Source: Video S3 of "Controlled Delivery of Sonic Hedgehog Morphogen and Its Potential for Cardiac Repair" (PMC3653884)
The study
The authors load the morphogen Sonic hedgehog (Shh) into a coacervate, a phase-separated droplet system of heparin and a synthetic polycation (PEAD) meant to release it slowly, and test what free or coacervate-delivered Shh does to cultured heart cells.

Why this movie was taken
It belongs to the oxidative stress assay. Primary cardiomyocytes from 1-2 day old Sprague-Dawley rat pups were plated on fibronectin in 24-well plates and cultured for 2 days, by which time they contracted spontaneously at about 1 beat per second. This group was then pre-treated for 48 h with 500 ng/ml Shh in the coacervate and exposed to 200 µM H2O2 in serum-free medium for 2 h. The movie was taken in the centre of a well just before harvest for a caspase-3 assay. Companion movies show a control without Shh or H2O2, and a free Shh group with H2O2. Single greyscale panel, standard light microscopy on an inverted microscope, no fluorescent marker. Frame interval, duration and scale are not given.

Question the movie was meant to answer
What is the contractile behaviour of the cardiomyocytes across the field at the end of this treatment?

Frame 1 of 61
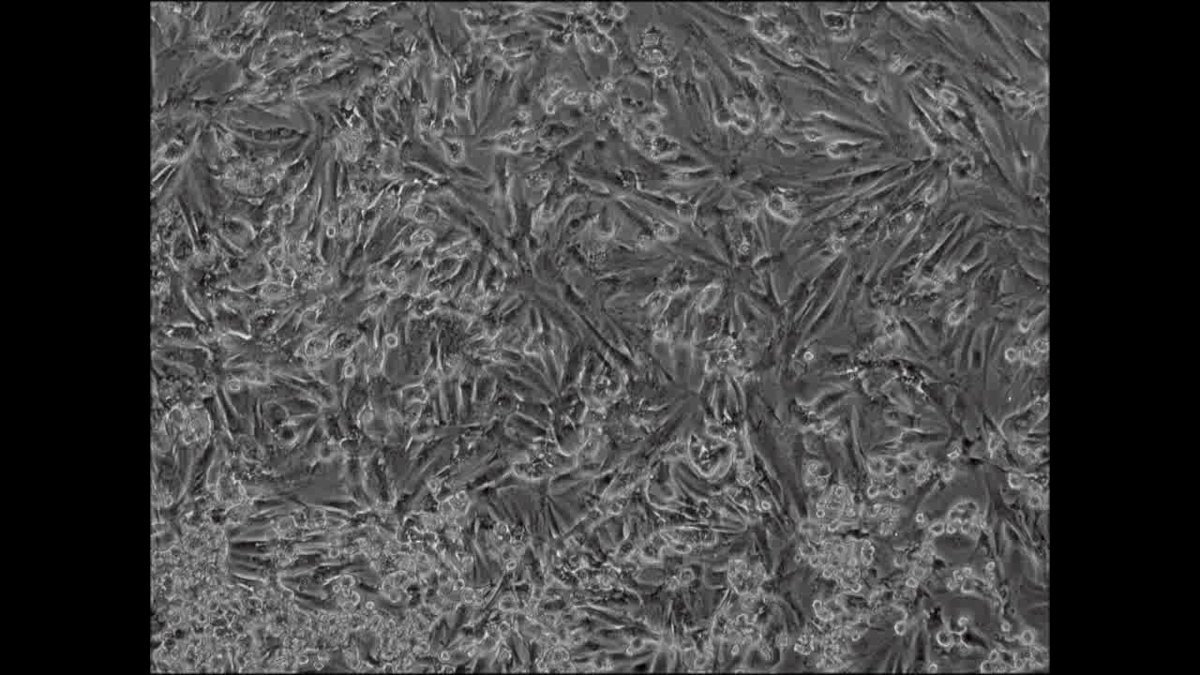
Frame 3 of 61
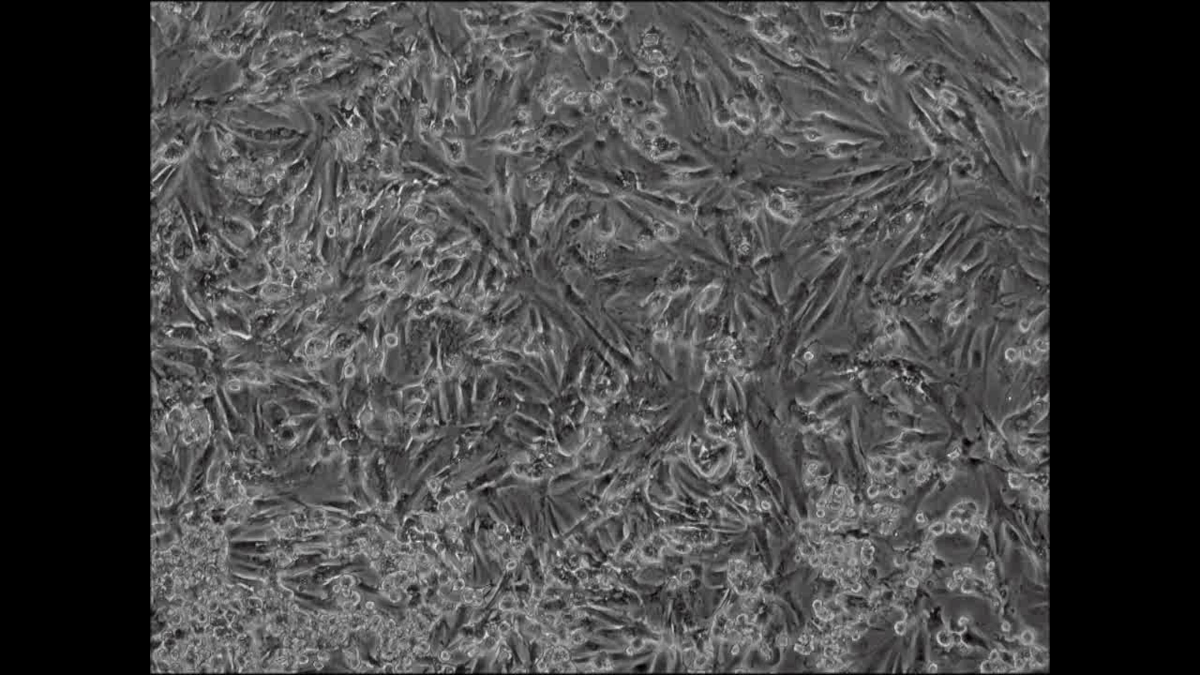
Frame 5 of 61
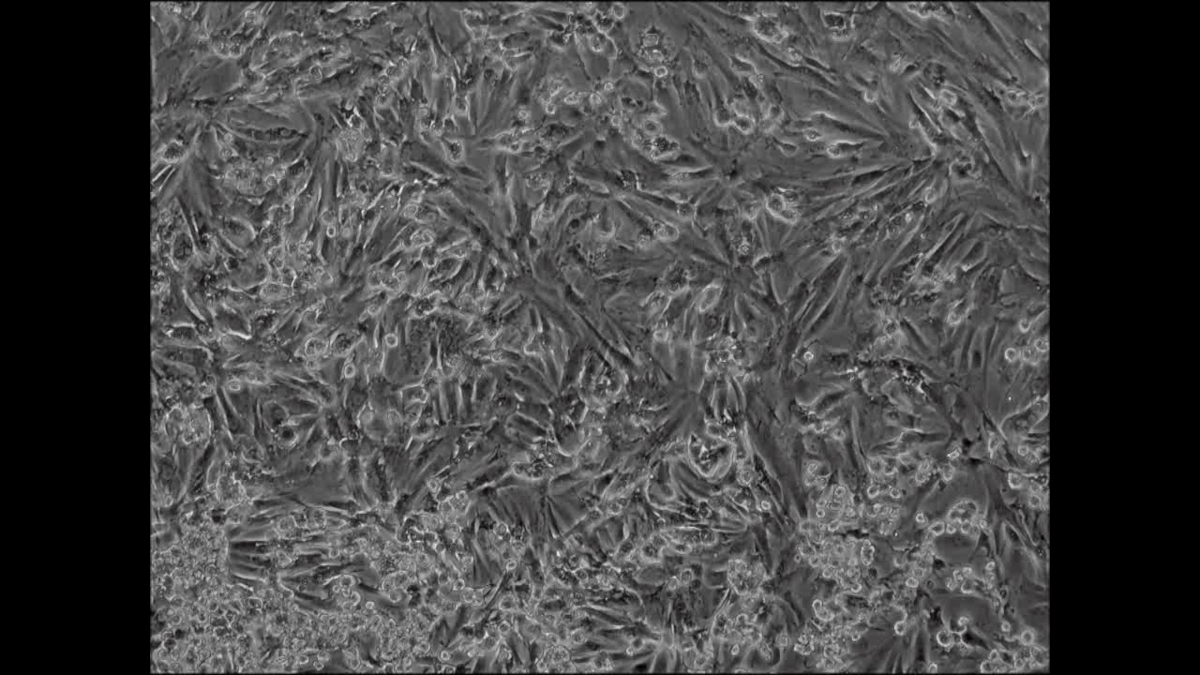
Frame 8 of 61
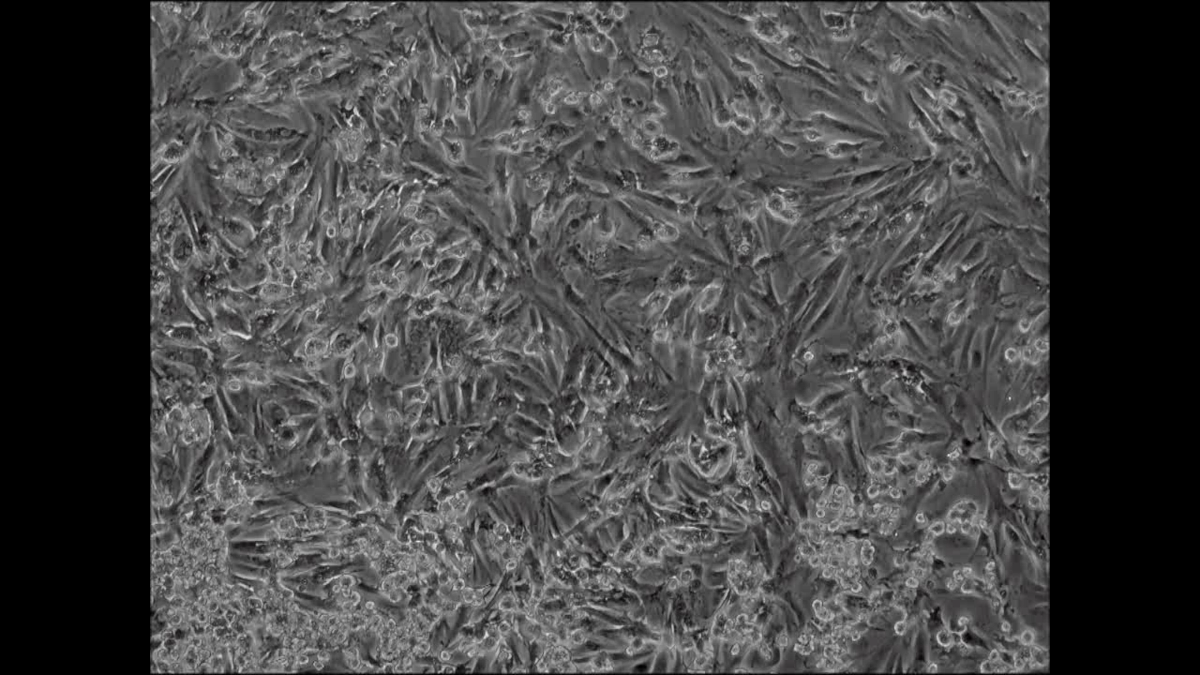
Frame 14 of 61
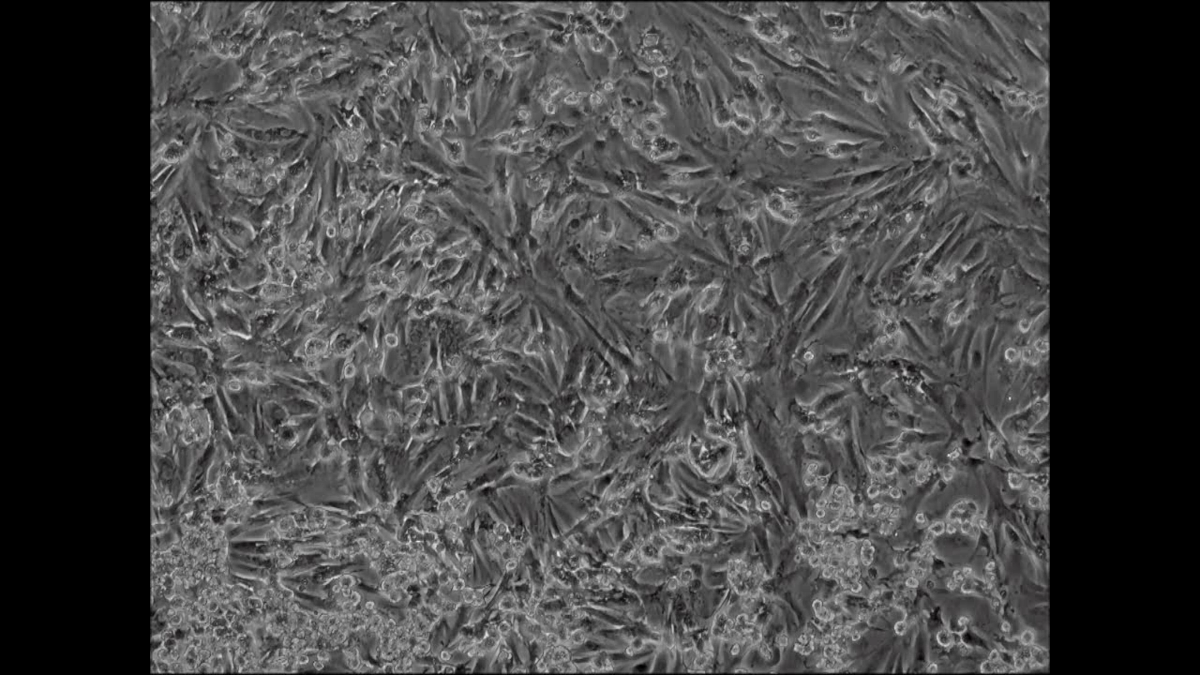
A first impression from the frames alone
Myocytes in a confluent sheet twitch independently, and near neighbours are no better synchronised than distant cells. Seen, from motion recorded in the notes: a fixed set of sites moves repeatedly by a few percent of a cell width with no shared phase. Known: cultured neonatal myocytes that touch usually couple through connexin 43 and the fastest pacemaker captures the others. Partial uncoupling would be expected to leave local patches of synchrony, so the lack of distance dependence is odd. Inference: coupling may be lost almost cell by cell, active myocytes may be separated by fibroblasts, or each cell may be driven by its own calcium waves without an action potential. The background predicts stress but not this pattern.

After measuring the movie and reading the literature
Stressed heart cells twitch mostly out of step
In one field of rat heart cells given Shh coacervate and then hydrogen peroxide, a few dozen spots twitch with no beat shared across the field, unlike an untreated field that beats as one, but one small group of neighbours still contracts together.

Untested first: no movie shows H2O2 without Shh, and calcium, voltage and junctions were not recorded. Cause and mechanism are therefore inference. Each group is one field, with 16 usable images over about 1.6 s.

A healthy confluent sheet of neonatal heart cells should beat as one. The untreated control does: 104 of 106 measured sites follow one contraction, which recurs after about 33 file frames. The measurement therefore finds synchrony where it exists.

The Shh-coacervate field after H2O2 is different. About 6% of it moves, as 27-53 spots depending on settings, with displacements up to 0.35 px rms over a 0.02 px floor. Separate image tiles agree on this motion (r=0.96), so it is real. The spots share no field-wide beat: mean correlation 0.208 against 0.216 by chance. Outside one group, strongly correlated pairs are no more frequent than chance at 4 of 4 settings, for example 16 of 1225. The apparent rate, about 3 Hz, may be aliased.

The first reader's distance claim fails. Near pairs are better correlated than far ones at 4 of 4 settings. Part of this is a lower-right group with one shared contraction, two sites matching at r=0.99 over 70 px. Removing it leaves a weak excess, significant at 2 of 4 settings, which corrects my earlier statement. The group was chosen after looking, shows a single event, and could be one contracting unit pulling on its surroundings.

The free-Shh field shows the same mixture more clearly: a large patch beats twice, about 30 frames apart, and outside it near pairs show no excess at 4 of 4 settings.

The best reading is ordinary injury physiology: oxidative stress makes some myocytes oscillate out of step, while closed junctions or silent neighbours prevent capture. Calcium-overloaded myocytes in rat heart do this without recruiting neighbours (PMC9842683), and neonatal monolayers desynchronise under 2-APB (PMC3338611). Cell-confined calcium waves are the leading mechanism at about 45%, barely ahead of action-potential beating in isolated cells. Reentry is disfavoured by the spread of frequencies but not excluded.

The authors already say cells beat 'rapidly and irregularly' in both treated groups and that more beat with coacervate, which my site counts support in direction. They do not report synchrony or surviving groups; Fig 4 shows only caspase-3 and Fig S1 only purity. What remains new is a count in a known kind of injury response.

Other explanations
Mechanism (competing with calcium waves, 45%): action-potential automaticity in myocytes isolated by silent, dying or non-muscle cells, with or without junction loss, 40%: fits the still area; fibroblasts alone unlikely, since the control is synchronous and plated cells are mostly MHC-positive. Fast reentry or a travelling beat with large delays, 10%: against, all-pair lagged correlation equals null and dominant frequencies spread over bins 1-8 rather than one (4,4,3,7,13,12,9,1); for, near pairs gain under lag, and a planted rhythm with one-image jitter falls to 0.49. Noise, codec or drift, <3%: rejected by tile agreement and control. Synchrony hidden by slow sampling, <3%: simultaneous sampling keeps zero-lag synchrony (0.93 when planted).
Cause (competing with H2O2, 75%): Shh effect 10%, serum-free medium or cooling during filming 10%, well-to-well variation 5%; none testable here.
For the lower-right group: mechanical pulling by one contracting unit instead of electrical coupling. Displacements at frame 36 point in different directions, (838,599) and (906,612) rightwards, (936,664) leftwards; this rules out uniform drift but also fits convergence on a single unit. Undecided.

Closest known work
NEAREST, opened: PMC9842683, permeabilised rat heart: high-frequency calcium waves (131/min) with contractions asynchronous among myocytes, not extending to neighbours, unresponsive to pacing. Same pattern; differs in whole heart, saponin and calcium imaging. Left as new: only the count of desynchronised sites and surviving groups in these H2O2-treated neonatal sheets.
PMC3653884 (opened; source): same movies, 'rapidly and irregularly'.
PMC3338611 (opened): confluent neonatal rat myocytes oscillate together; 2 uM 2-APB desynchronised them; cites Cx43 mutation doing so. No H2O2.
PMC9852550 (opened): neonatal monolayers after ischaemia-reperfusion; mitochondrial potential asynchronous among neighbours, linked to oxidative stress and reentry. Not contraction.
PMC9456330 (opened): stress-related Cx43 remodelling in iPSC myocytes; low coupling gives dyssynchronous contraction.
PMC3596595 (opened): cadherin dismantling; no synchrony passage found.
PMC6895104, PMC8178324: search entries only, not opened.

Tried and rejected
Raw frame differences (codec settling and held frames). Absence of distance dependence (fails). My own claim that the lower-right group explains the near-pair excess (only partly: still significant at 2 of 4 settings without it). In free Shh, removing the patch does remove the excess at 4 of 4 settings (p 0.32-0.69), though strong pairs there slightly exceed the null limit at one setting (3/120, limit 2). Maximum domain sizes in a check are failed background labels, unused. Not runnable: rates above 5 Hz, calcium, voltage, connexin, pacing, H2O2-only control.

